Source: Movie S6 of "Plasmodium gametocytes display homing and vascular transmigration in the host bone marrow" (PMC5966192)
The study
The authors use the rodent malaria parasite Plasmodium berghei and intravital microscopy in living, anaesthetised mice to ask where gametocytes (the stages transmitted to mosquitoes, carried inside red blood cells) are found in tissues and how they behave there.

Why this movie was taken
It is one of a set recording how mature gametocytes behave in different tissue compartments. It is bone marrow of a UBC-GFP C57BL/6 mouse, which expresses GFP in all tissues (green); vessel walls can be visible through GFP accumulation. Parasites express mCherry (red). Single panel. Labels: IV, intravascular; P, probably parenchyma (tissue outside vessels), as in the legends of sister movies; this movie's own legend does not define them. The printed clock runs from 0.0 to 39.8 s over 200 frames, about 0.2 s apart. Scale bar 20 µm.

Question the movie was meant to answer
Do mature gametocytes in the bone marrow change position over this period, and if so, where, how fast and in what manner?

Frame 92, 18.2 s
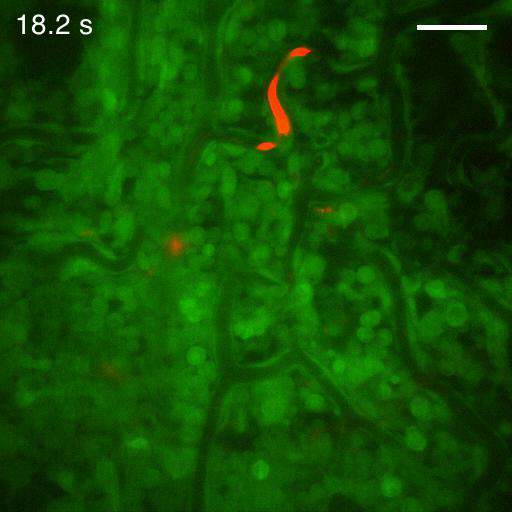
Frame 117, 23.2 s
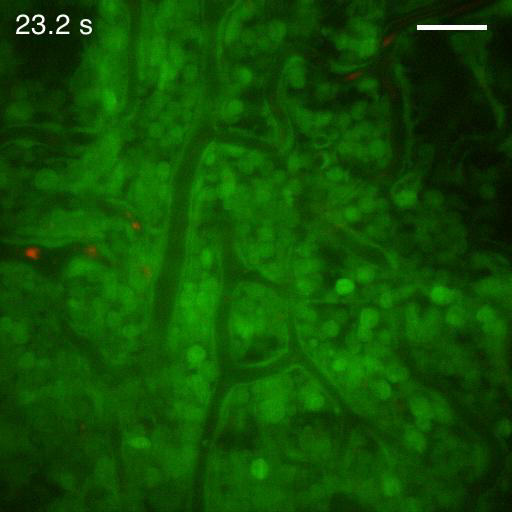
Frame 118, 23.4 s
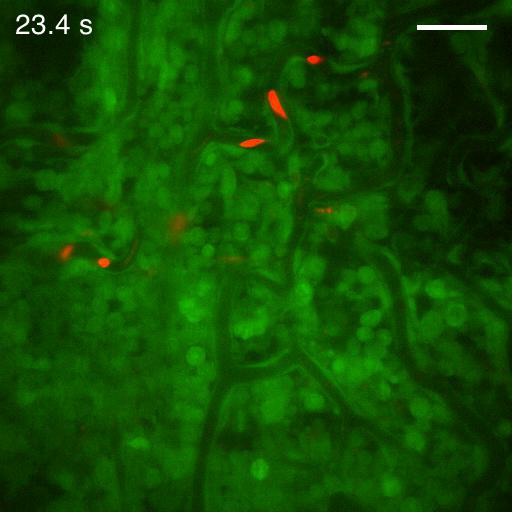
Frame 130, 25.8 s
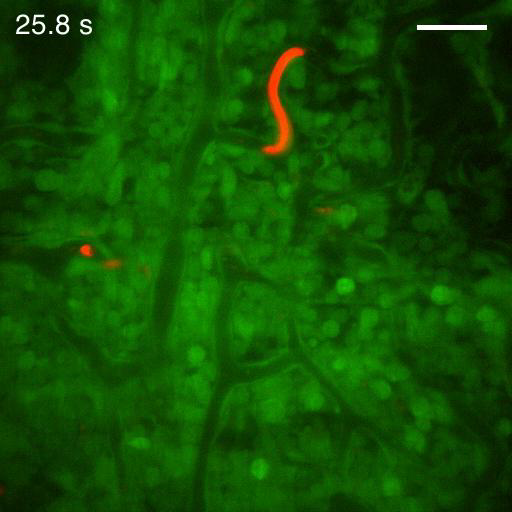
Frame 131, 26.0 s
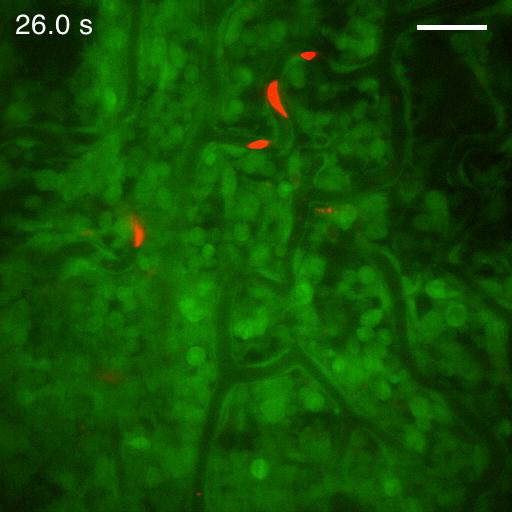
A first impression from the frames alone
A near-stagnant marrow vessel switches to sustained parasite traffic as a GFP-bright host cell passes; the cell may have arrived from upstream rather than been the plug. Earlier notes record creeping contents in this vessel for 18 s, then a GFP-bright cell sliding through it (18.4-20.2 s), then repeated parasites to the end (seen here at 21.6, 23.2, 23.4, 25.8, 26.0, 32.8 and 34.0 s). The notes guessed a released leukocyte plug. At 18.0 s, however, the curved capillary lumen looks diffusely GFP-filled, just before the GFP-bright cell appears in the bending vessel. That cell could therefore have been delivered through the capillary and wide vessel into a branch that was already reopening, since its contents were reported to speed up beforehand. Either way, local control of flow would decide which branches gametocytes enter. Both the plug and the link between the two GFP signals are inference.

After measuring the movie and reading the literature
Blood cell plug clears, parasite traffic starts
In one small marrow vessel that was almost still for about 18 seconds, malaria parasites began streaming through about one second after a bright host cell, probably a white blood cell jammed at its entrance, squeezed out; one vessel in a second movie carried no parasites while similar cells sat in it.

Cause is untested: these movies have no plasma, leukocyte or wall label. What follows is one switch seen in one S6 vessel, with two looser episodes in one S8 vessel.

In S6 the bending vessel is in focus from the start, but almost nothing moves. Its contents keep their texture between frames (red correlation 0.60), while three neighbours decorrelate. Faint features creep, the clearest speeding from 0.6 to 1.9 um/s. Parasites appear in 0 of 101 frames, then 46 of 99. None of six other traced vessels switches, and focus is stable.

What changes is a GFP-bright host cell. Its out-of-focus glow is at the upstream end well before release. Its front edges forward, then escapes: 25 px at frames 2-20, 42 at 76-80, 56 at 90, 165 at 97. It is about 4-5 by 10-11 um, in a lumen roughly that wide. Parasites pass from frame 102, one second after it leaves the bend. The first reader's alternative, delivery at 18.0 s through the curved capillary, fails: the cell was already there, and that GFP-filled capillary is a depth-shifted frame.

The plug was not a perfect seal: early on, contents moved about 30 px while the visible front moved about 7. Either fluid leaked past or the cell moved in depth.

S8 shows cells arriving. They enter one vessel at frames 30-34 and 170-173. Traffic is 0 of 38 frames while the site is GFP-bright and 69 of 162 otherwise, with neighbours still flowing. But these are two blocks, defined after viewing and not shift-tested. Only the second arrival matches its stop; the first stop begins about ten frames before the cell is seen and restart lags departure by about sixteen. S7 is ambiguous and S5 shows none.

A pressure change that carried the cell, or wall narrowing that held it, is not excluded. Leukocyte identity is inferred from GFP and size.

In the text passages, Figs 4 and 5 and legends read, the paper reports no plug or stall; fig. S5 itself was not viewed. Leukocyte plugging is known in brain, and infected cells follow stop-and-go flow in placenta. What is left as new is a well-resolved release in marrow with parasites as the flow tracer: a new case of a known kind, its importance for gametocyte homing untested.

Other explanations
1. Cell delivered at 18.0 s through the curved capillary and wide vessel: about 0.03. Against: GFP already at the bend entrance; frame 91 is a depth shift. No direct connection to that capillary was traced.
2. Pressure change or another block elsewhere restored flow and merely carried the cell: about 0.13. For: contents moved and accelerated early, faster than the visible plug front; S8 traffic stopped before the first cell was seen and restarted late. Against: other S6 vessels unchanged; S8 second arrival matches its stop.
3. Wall or pericyte narrowing that trapped the cell: not excluded, may act jointly with the plug; no wall marker. Included in the remaining uncertainty.
4. Depth change unmasking traffic: below 0.02.
5. Chance gap in parasites: unlikely, contents themselves were nearly static.

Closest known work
Nearest opened: PMC8962364 (passages): leukocyte plugging contributes to transient capillary stalling; brain, pericyte loss, no parasites. PMC3561179 (opened, a check, passages): P. berghei-infected cells in placenta move or stay according to heterogeneous, stop-and-go flow; attributed to trophoblast shape change. PMC7156750 (opened, a check, passages): contractile arteries regulate marrow flow; no leukocyte plugs in passages read. Abstracts only: PMC7303150, PMC11710454 (neutrophils stalling brain capillaries); PMC3118350, PMC4102563 (brain leukocyte accumulation in P. berghei malaria). PMC6508667 could not be opened. What is left as new: one resolved release in marrow with parasite traffic as flow tracer, plus two looser episodes in a vessel whose tissue the S8 legend does not name.

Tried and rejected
Depth drift. Delivery through the capillary at 18.0 s. Field-wide flow change. A second S6 leukocyte around frames 157-166: only a small GFP body at 163-164 among shifted frames; it did not visibly stop traffic. S5 tile at x 360, y 456: a static parasite that shifts slightly. S7 pause, about frames 76-100: GFP covers part of the lumen at 78-84, depth shifts coincide, so ambiguous. The tile screen did not pick out the S8 case; kymographs did. Green lumen correlation is also raised by depth drift in flowing vessels (S7 left path 0.30-0.85, S5 0.33), so green correlation alone is weak evidence of stasis. Small red signal travelled with the S6 GFP cell (red maximum 107, frame 95); unexplained.

